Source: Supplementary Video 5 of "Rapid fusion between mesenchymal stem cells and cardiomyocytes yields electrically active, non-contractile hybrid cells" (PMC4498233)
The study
The authors culture human bone marrow-derived mesenchymal stem cells (hMSCs) together with neonatal rat ventricular myocytes (NRVMs) and examine how the two cell types interact directly, using fluorescent labels, live imaging and electrical recordings.

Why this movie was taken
It belongs to the live imaging of early co-cultures. hMSCs carry gCaMP3 (green), a cytoplasmic calcium indicator that both marks the hMSCs and gets brighter when calcium rises. NRVMs were transduced with mCherry (red); some may show little or no label. Grey is transmitted light (DIC). hMSCs were added on top of NRVMs plated 5 days earlier; imaging began about 4 h after that, at sites where an hMSC lay close to NRVMs. The methods give one image per channel every 2.5 min for 3.5 to 4.5 h; whether this file keeps exactly that interval is not certain. The caption gives only the video number; no drug is mentioned for this movie. Single panel; no clock or scale bar is visible in the first and last frames.

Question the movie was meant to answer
What happens to the labels, shape, position and calcium signal of an hMSC and a neighbouring NRVM during the first hours of co-culture?

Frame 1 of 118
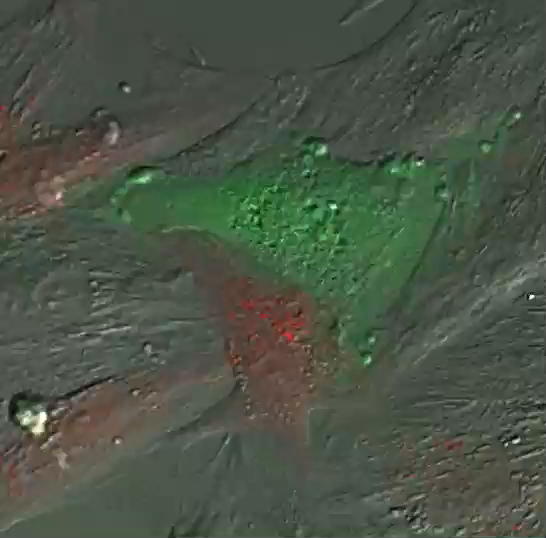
Two cell types that differ in excitability meet here. NRVMs fire action potentials, let calcium in, release more from the sarcoplasmic reticulum and contract; hMSCs are non-contractile, migratory stromal cells whose calcium signals usually come from internal stores. Where they touch, they could adhere, couple through gap junctions, exchange material through thin membrane bridges or vesicles, or fuse. Gap junctions pass ions and small molecules but not proteins the size of gCaMP3 or mCherry, so mixing of the two labels would require cytoplasmic continuity or transfer of packaged protein.

About 4 h after seeding, the hMSC has already attached and spread into a broad, tapering sheet, with gCaMP3 throughout its cytoplasm, a granular, organelle-rich centre and small rounded blebs along its margins. Its long lower edge lies against an mCherry-labelled cell, presumably an NRVM, whose label is diffuse with bright puncta, probably mCherry accumulated in lysosomes. The labels remain largely separate, so the two cytoplasms do not appear to have mixed; at the hMSC's lower tip both signals occur together, which could be simple overlap of one cell on the other. Surrounding cells carry little or patchy mCherry. One frame cannot separate calcium level from indicator amount or cell thickness, so this brightness is only a baseline.

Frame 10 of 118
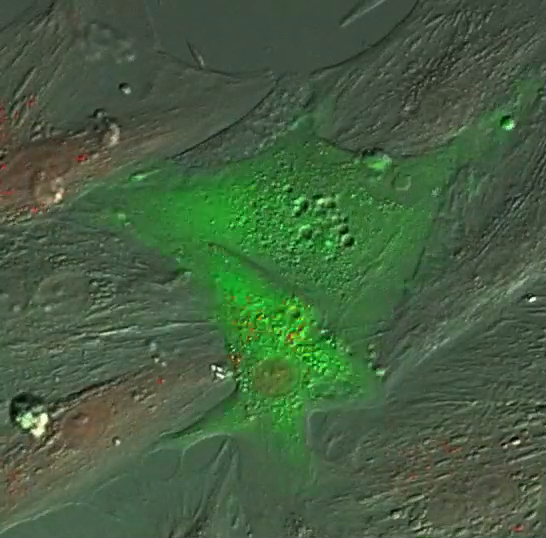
The hMSC and its mCherry-labelled neighbour have become continuous, and protein passes both ways. By frame 9 the neighbour's diffuse mCherry has dropped by about a third while other mCherry cells hold theirs; a faint gCaMP3 tint appears in it, strongest along the contact, and mCherry begins to show in the hMSC's tapering arm. In the next frame, about 2.5 min if the stated interval holds, gCaMP3 fills the neighbour's whole outline and mCherry spreads across the hMSC. Neither protein fits through gap junctions, and gCaMP3 goes around the nucleus, which still holds mCherry. That argues for filling through a membrane opening, probably partial or full fusion, rather than one cell sliding over the other. The mCherry puncta stay in place, as expected for organelle-bound label.

The recipient is now brighter than most of the donor, and the hMSC brightens too, most in its arm. Dilution alone would not do this, so calcium has probably risen. Nearby NRVMs are caught shortened in the same frame, so a beat is a likely source. The boundary ridge persists.

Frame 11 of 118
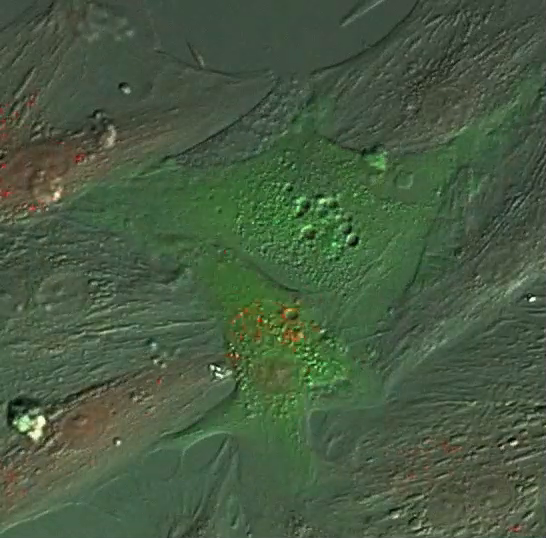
The joined cells come down from a calcium rise while the protein mixing remains. gCaMP3 dims sharply within one frame in both the recipient and the hMSC, yet it still fills the recipient's cytoplasm and processes. Dilution should not dim both sides at once, so falling calcium is the best explanation. The nearby NRVMs, shortened at frame 10, have relaxed again, so the fall probably follows the end of a beat. The shared fall fits connected cytoplasms, though simultaneous signalling in two cells is possible. Calcium would have entered or been released during the beat, then been cleared by pumps and exchangers.

With the indicator dimmer, the exchange shows in both directions. A weak mCherry signal now covers the hMSC's outline, while the recipient's diffuse and nuclear mCherry are well below their starting level and other mCherry cells are unchanged. The hMSC's gCaMP3 also rests lower than before the opening, as expected if it has shared indicator. Bright puncta remain on the recipient's side and the boundary ridge persists, so larger organelles have not mixed and the opening may still be local.

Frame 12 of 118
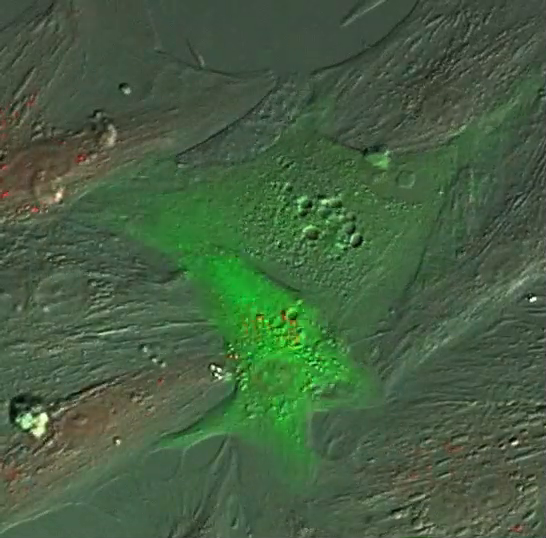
Calcium has risen again in the recipient and the adjoining hMSC arm, so frame 11 looks like a trough between rises rather than the end of one response. The gCaMP3 signal rebounds within one frame throughout the recipient and its lower processes, faster than gradual protein transfer alone would explain.

The rise is uneven: strongest in the recipient near the contact, weaker along the hMSC arm, and almost absent from the hMSC's granular body, which stays near its frame 11 level. This suggests calcium released or admitted mainly on the recipient side, reaching the arm, then being buffered and pumped away before it fills the hMSC.

Nearby NRVMs are shortened again in this frame, as they were at frame 10 and not at frame 11. The recipient itself shows no clear shift, but the shared timing suggests that it is excited with the beating layer around it, as a coupled NRVM would be. The mCherry spread over the hMSC persists, while the puncta remain on the recipient's side.

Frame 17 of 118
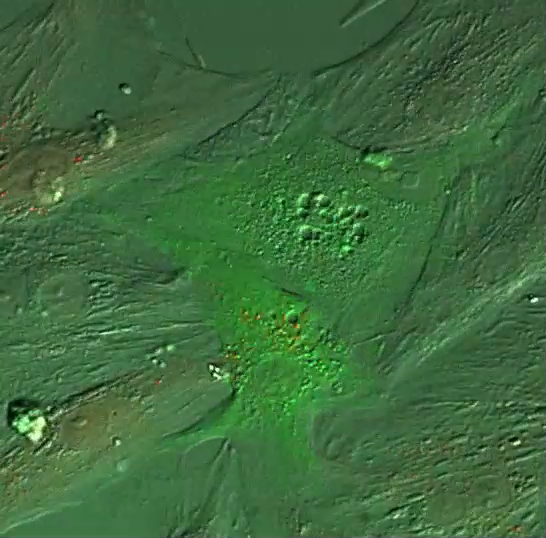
The joined cells cycle calcium repeatedly, with the recipient and adjoining hMSC arm high at frames 12–13, low at 14, high at 15–16, then low again. The surrounding NRVMs follow the same pattern: they are shortened at frames 12, 13, 15 and 16 and relaxed at 14 and 17. The rises are therefore most likely beats shared with the NRVM layer, and a trough every third frame may come only from sampling a faster rhythm every few minutes. Slow store-driven oscillations would not explain why neighbours contract in the same images.

The latest drop is real, because the recipient loses most of its contrast with the hMSC body, although the whole field, including cell-free areas, brightens and hides its absolute size.

The recipient's nucleus has lost most of its mCherry while neighbouring nuclei keep theirs, as expected if mCherry, small enough to pass nuclear pores, drains into a larger shared cytoplasm. Puncta shuffle around the nucleus but stay on the recipient's side, and the boundary ridge persists, so organelles have not visibly mixed.

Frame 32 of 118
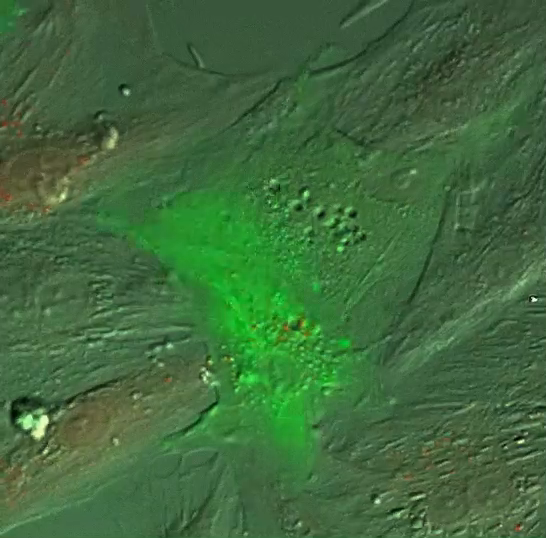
The joined cells fire strongly at frame 18, fade over the next few frames, stay mostly low, then light up again. A slight rise near the contact appears at frame 26, and from frame 31 gCaMP3 climbs until by frame 32 it is high through the recipient, its lower process and the whole adjoining arm. Nearby NRVMs are caught shortened at frames 18, 25 and 32, close to each of these rises, so beats sampled at irregular phases explain the broken rhythm better than bursts from stores.

The contact itself is changing. The ridge between the cells thins to a faint line and can no longer be followed by about frame 31, when mCherry puncta begin to reach into the arm. In rat MSC–cardiomyocyte pairs, full fusion reorganised the membranes whereas partial fusion left the contact border visible (PMC3572044), so this favours wider merging.

The surge is strong over the arm but only weak in the granular hMSC body, probably because buffers and pumps limit its spread; overlap of the recipient with the arm is also possible. At rest the recipient's nucleus stays depleted of mCherry.

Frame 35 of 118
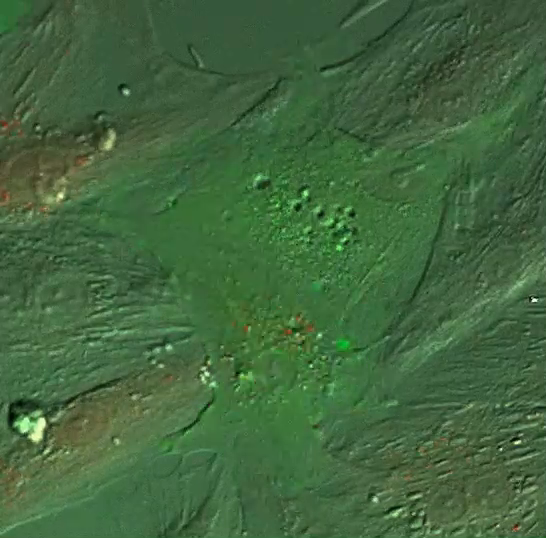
The recipient and adjoining arm show high calcium through frame 34, then clear it by frame 35, leaving them about as bright as the hMSC body. Three high samples in a row could mean a sustained plateau, but nearby NRVMs are clearly shortened at frames 32 and 34 and nearly relaxed at frame 33, so separate beats caught close to their peaks, perhaps over a raised baseline, fit at least as well. Pumps and exchangers probably end each one. The part of the hMSC body nearest the arm had brightened a little and dims slightly with them; the far side does not change.

With the indicator dim, the arm looks faintly mCherry-tinted compared with the hMSC body, over part of the area that surged, and no ridge separates it from the recipient. That strengthens the idea that the arm has become part of the recipient's cytoplasm, while calcium exchange with the rest of the hMSC is limited. The small gCaMP3-bright spot at the recipient's edge persists through the fall, so it is probably concentrated or trapped protein rather than a calcium signal. Puncta remain clustered on the recipient's side.

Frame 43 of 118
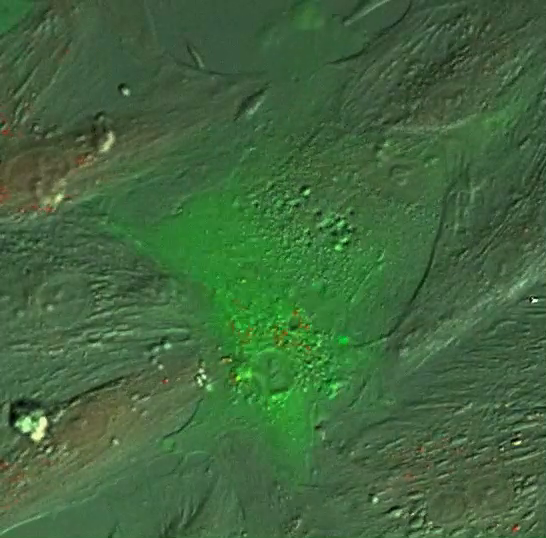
Calcium in the recipient fires twice more, and only the second rise travels far. At frame 38 gCaMP3 brightens around the recipient's nucleus and toward the contact while most of the arm stays dim. After a low at frames 39–41, a broader rise fills the recipient and arm at frame 42, persists at frame 43, and extends at about half strength into the near part of the granular hMSC body. Nearby NRVMs are shortened at frames 38 and 42, so both rises probably belong to beats of the layer. The smaller territory at frame 38 may be a beat caught early or late, or one that failed to spread.

The arm and recipient thus do not always light up together, and the hMSC body is beginning to share the signal, as would follow if the path between them is opening. Some of its larger blebs have gone. From its upper end, a faintly gCaMP3-labelled lobe spreads into the cell-free gap, probably an hMSC lamella, so the cell still seems motile. mCherry puncta shuffle but remain above the recipient's nucleus.

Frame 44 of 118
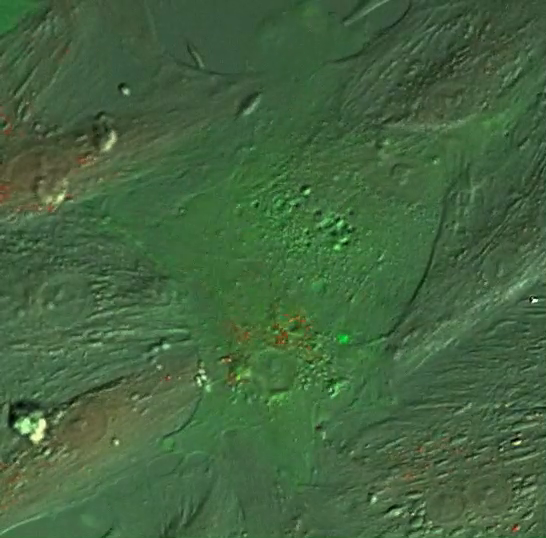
The recipient has cleared the calcium rise that began around frame 42. gCaMP3 drops within one frame around its nucleus, down its lower process and out along the arm, and the near part of the hMSC body dims with them, leaving all of these close in brightness. The order in which they fell is lost within the interval. Nearby NRVMs are relaxed, as expected between beats. Pumps and exchangers returning calcium to stores or out of the cell probably work throughout this cytoplasm, so recovery need not retrace the rise's path.

The far side of the hMSC body changes much less, so calcium still seems to weaken with distance from the recipient. With the indicator dim, diffuse mCherry reappears around the puncta and faintly into the arm's base, while the recipient's nucleus hardly stands out in mCherry. Neighbouring nuclei keep their label under the same light, so dilution into the larger shared cytoplasm is more likely than bleaching. The puncta still cluster beside the recipient's nucleus, so its organelles have not dispersed into the hMSC.

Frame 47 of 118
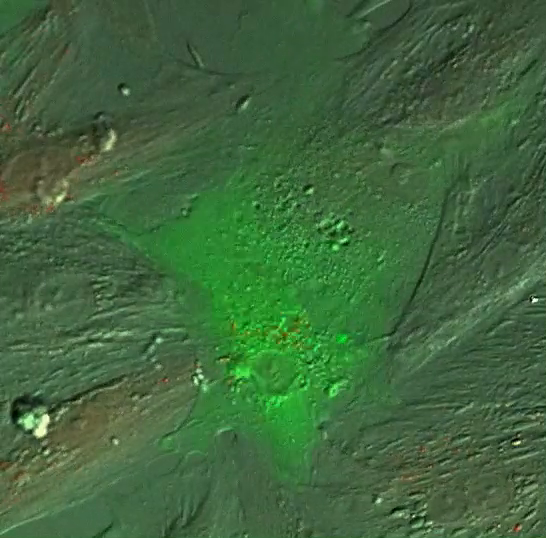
After three quiet samples, the recipient fires calcium again, and this time the whole recipient–arm unit takes part with much of the hMSC body. gCaMP3 stays low through frames 44–46, then jumps within one frame around the recipient's nucleus, down its lower process and up the arm nearly to its tip. At frame 38 most of the arm stayed dim, so this rise is larger, travelled further, or was caught nearer its peak. Nearby NRVMs are clearly shortened in the same frame and relaxed before it, so this is most likely a beat of the layer that the recipient shares.

The granular hMSC body rises by about half as much as the recipient, and its far side less still. A gradient of this kind is what calcium spreading from the recipient through a wide opening, while being buffered and pumped, would produce; an overlapping, thinning cell edge could contribute. The recipient's nucleus remains a dim disc, as expected for a largely cytoplasmic indicator. The mCherry puncta remain above it, so organelles have still not visibly dispersed.

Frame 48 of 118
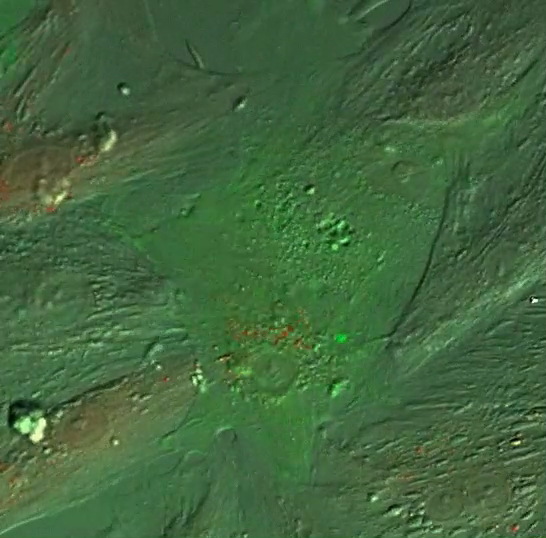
The recipient, arm and hMSC body clear their calcium within one frame, so the broad rise at frame 47 was high in only one sample. gCaMP3 drops together around the recipient's nucleus, down its lower process, up the arm and across the body. The nearby NRVMs have relaxed again too, so the rise could have been as brief as a single beat; sampling only shows that it lasted less than two intervals. Reach and apparent duration are not tightly linked: this rise travelled far yet was high in one sample, against three at frames 32–34.

The arm falls to slightly below the hMSC body. The arm's earlier brightness was therefore mostly calcium, not extra indicator. Diffuse mCherry shows faintly again around the recipient's nucleus, and the puncta keep their place above it. The gCaMP3-bright spot at the recipient's edge outlasts the fall, supporting trapped protein.

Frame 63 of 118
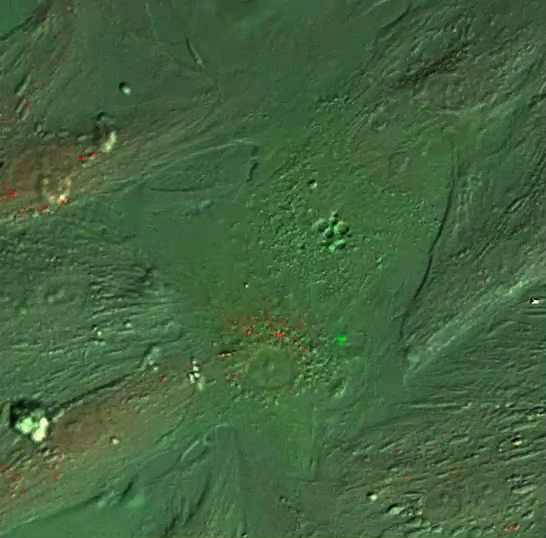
The joined cells fire at least twice more, then settle into a low calcium state. gCaMP3 stays low to frame 53, begins to rise at frame 54 and at frame 55 lights the recipient, its lower process and the arm, with a weaker rise across the hMSC body. It is low again at frames 56–57. A second, smaller rise at frame 58 is brightest in the arm's base and its neighbouring cytoplasm. All parts are low from frame 59 to 63. Nearby NRVMs are shortened at frames 53 and 58, beside both rises, which again points to beats caught at different phases.

The hMSC body stands out less from its surroundings than before. Indicator shared with the recipient, lower resting calcium, bleaching, a thinner cell or rescaled contrast could each explain that. With gCaMP3 dim, a diffuse mCherry haze extends from the puncta into the arm's base, supporting cytoplasm shared between arm and recipient, while the puncta stay clustered above the nucleus.

By frame 61 a smooth, weakly labelled cell edge has appeared along the arm's upper side, probably a lamella advancing over or under it, so cells here remain motile.

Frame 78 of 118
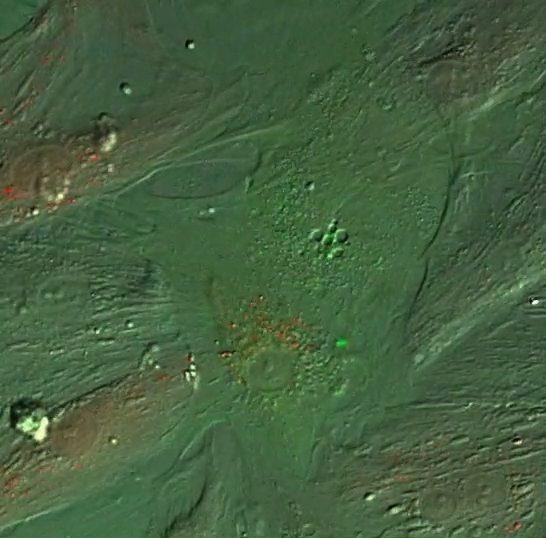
The joined cells fire again, briefly at frame 64 and broadly at frame 69, then fall quiet. At frame 64 gCaMP3 rises in the recipient and the arm's base and is low one frame later. At frame 69 it fills the recipient, its lower process and the arm, and reaches the hMSC body at about half strength; it fades over frames 70–72 and stays low from 73 to 78. Nearby NRVMs are shortened at frames 65 and 69, so these also look like beats. The rises are smaller than in the first hour, but indicator spread over two cells and fading fluorescence could account for that without weaker calcium.

The shared protein distribution persists. gCaMP3 remains in the recipient, while mCherry haze and scattered puncta reach further into the arm's base. The puncta still centre on the recipient's nucleus, so mixing of organelles remains limited. Nearby mCherry cells keep a distinct nuclear glow under the same illumination, whereas the recipient's nucleus does not, which favours dilution of free mCherry over bleaching. These neighbours show no obvious gCaMP3 filling, so protein transfer is selective.

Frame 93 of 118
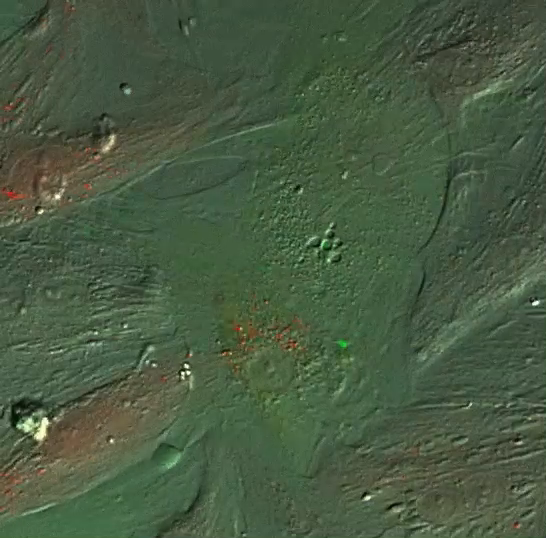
The joined cells now fire as one large unit, with the granular hMSC body taking a full part. After a quiet stretch, gCaMP3 jumps at frame 79 through the recipient, arm and body, is low at 80–81, jumps again at 82, and stays low from 83 to 87. Further rises come at frames 88, 90 and 92, all including the body at half or more of the recipient's strength. gCaMP3 is down again by frame 93. Earlier rises reached the body weakly or in part, so calcium now crosses more easily. The opening may have widened, or the hMSC's own stores may respond; separate but coincident signalling is less likely. Nearby NRVMs are clearly shortened at frames 82 and 90, which ties at least these rises to beats.

The signal ends fairly sharply short of the upper granular region, which may be an unresponsive part or another cell, and spares the cell that has advanced along the arm. The field darkens at frame 91. The mCherry puncta still sit above the recipient's nucleus, while diffuse haze persists at the arm's base, so organelle mixing remains limited.

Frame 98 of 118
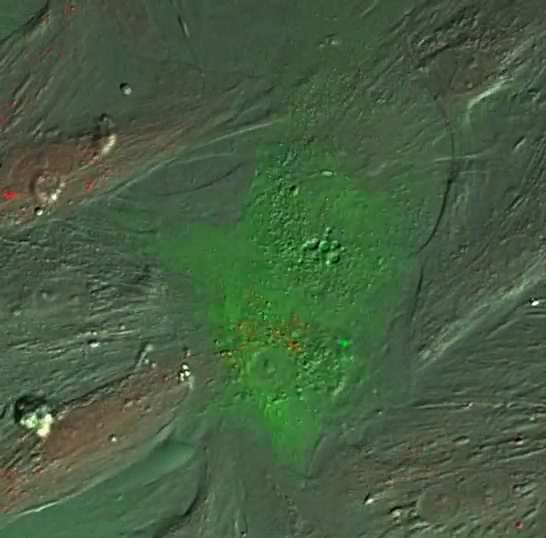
The recipient, arm and granular hMSC body rise in calcium as one unit again. gCaMP3 stays low through frame 96, brightens very slightly in the recipient at frame 97, then surges by frame 98 out to the arm's tip and across the body. Nearby NRVMs are strongly shortened at both frames 97 and 98, so the images probably caught two beats at different phases. The faint signal at frame 97 may therefore be timing rather than a lead by the recipient, although a start on the recipient side remains plausible. Neighbouring mCherry cells carry no gCaMP3, so they can contract without showing a signal.

The body has joined every clear rise since frame 79, so the wider coupling looks lasting. The surge spreads a little further up the granular region than before but fades below its top, so that part may be poorly connected hMSC cytoplasm or a separate, overlapping cell. Puncta still cluster beside the recipient's nucleus, so calcium now spreads far more freely than organelles have mixed.

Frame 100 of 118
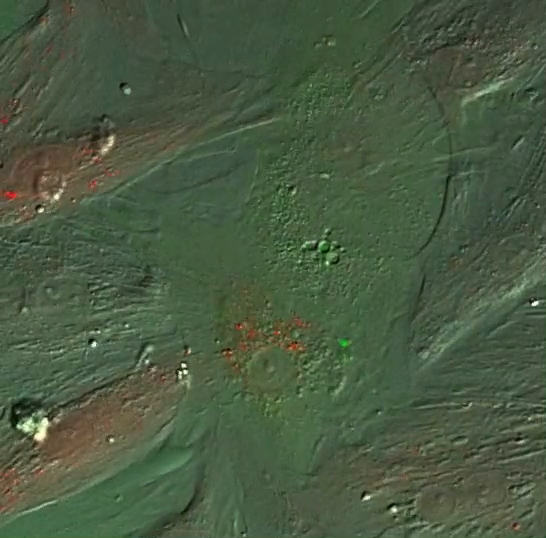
The joined cells clear calcium together, with the hMSC body recovering alongside the recipient and arm. By frame 99 gCaMP3 has dropped in all three, and it stays low at frame 100. The nearby NRVMs have relaxed as well, as expected between beats. Sampling hides which part recovered first, but the event was strong in only one image, so pumps and exchangers returned the whole compartment to rest within about two intervals.

At rest, the recipient, arm and body look similarly bright, as expected if gCaMP3 has largely evened out between them. The mCherry haze has not: it remains around the recipient's nucleus and at the arm's base, with a fairly distinct edge. Freely diffusing protein should spread, and much of the recipient's free mCherry left early on, so what remains is probably in small vesicles or otherwise retained, like the puncta.

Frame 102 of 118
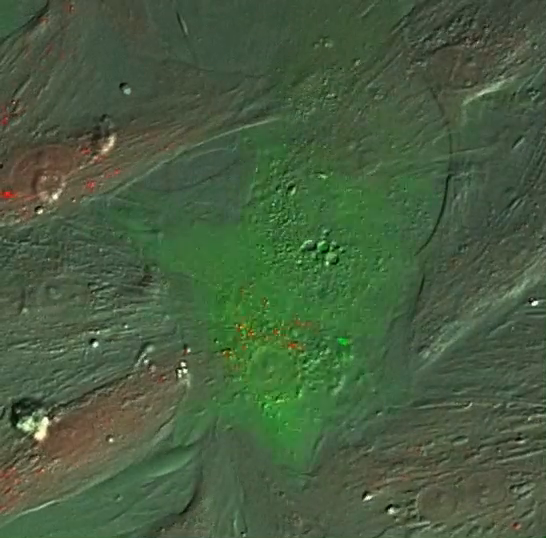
The joined cells stay quiet for one more sample, then fire together again, so firing as one unit now looks like their usual behaviour. gCaMP3 is low at frame 101 and by frame 102 is high from the recipient's lower process to the arm's tip and across the hMSC body. The signal is strongest in the lower process and around the recipient's nucleus, consistent with a start there, although more cytoplasm or indicator there would look the same. Only four frames separate this rise from the last, about 10 min at the stated interval, but beats between images would be missed, so this is not the true spacing. The nearby NRVMs are shifted only slightly in this frame, so if this is a beat, its calcium was caught before or after the peak of shortening.

The hMSC's rounded blebs brighten little compared with the cytoplasm around them, so some may be poorly connected to it. The lower edge of the upper granular region joins weakly, while its top and the mCherry neighbours show no gCaMP3 rise. The puncta remain above the recipient's nucleus, so calcium sharing still exceeds organelle mixing.

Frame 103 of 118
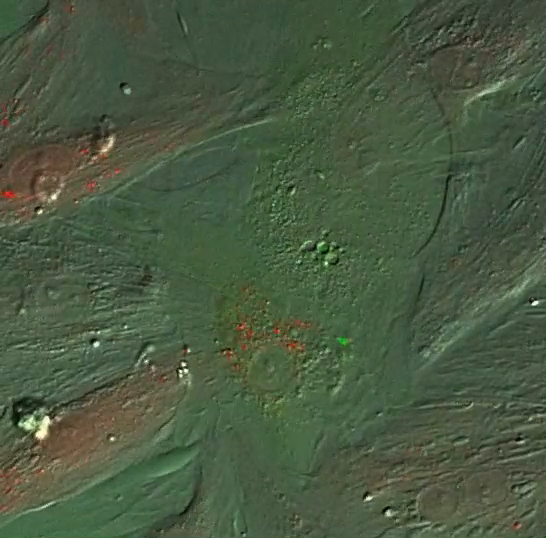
The joined cells clear calcium as one compartment again. gCaMP3 falls within one frame from the recipient's lower process to the arm's tip and across the hMSC body. Like the rise at frame 98, this one was strong in only one image, which is all that can be said of its duration at this sampling.

The recipient's nucleus and surrounding organelles keep their positions between the high and low states, so the recipient itself shows no clear shortening. Nearby NRVMs, however, are partly shortened in this frame. The transmitted-light and gCaMP3 images of one time point may be taken at slightly different moments, so the calcium fall and the partial shortening could belong to the same beating activity.

Some hMSC blebs now outshine the dimmed cytoplasm, fitting gCaMP3 trapped in poorly connected compartments. The mCherry haze at the arm's base coincides with granular, organelle-rich cytoplasm, supporting retention in vesicles. A few granules below the nucleus keep both signals, perhaps lysosomes holding both proteins or autofluorescent material.

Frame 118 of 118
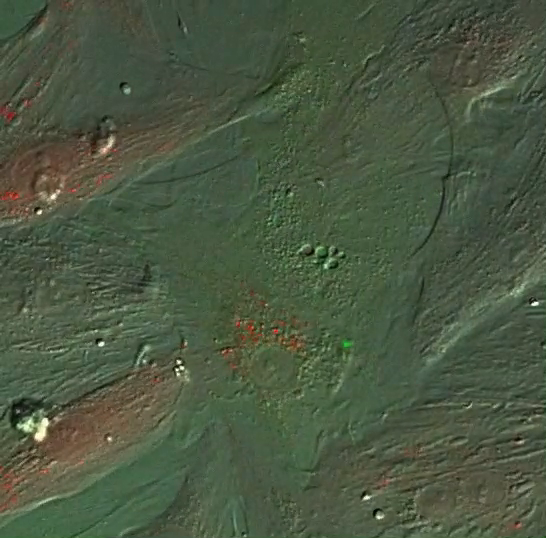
The recipient, arm and hMSC body share two more calcium rises, then stay quiet to the end. gCaMP3 is low to frame 107. At frame 108 it rises in the recipient and the arm's base, more weakly in the body. It is low at frames 109–110, then all three are bright at frame 111, dimming at 112. Nearby NRVMs are shortened at frames 107–108 and 111 and relaxed in between, so these look like two separate beats. The body is coupled but can respond less, or be caught at a different phase. At frame 111 the signal spreads weakly into the upper granular region, so at least part of that region now belongs to the same cytoplasm or responds with it.

All parts are low from frame 113 to 118, and the NRVMs stay relaxed in these samples. The mCherry puncta still crowd the recipient's nucleus, with a faint haze around them. The movie thus supports cytoplasmic exchange in both directions and calcium coupling with little organelle mixing. The lost boundary favours extensive fusion, and the shared timing favours an NRVM recipient, but neither is proved.

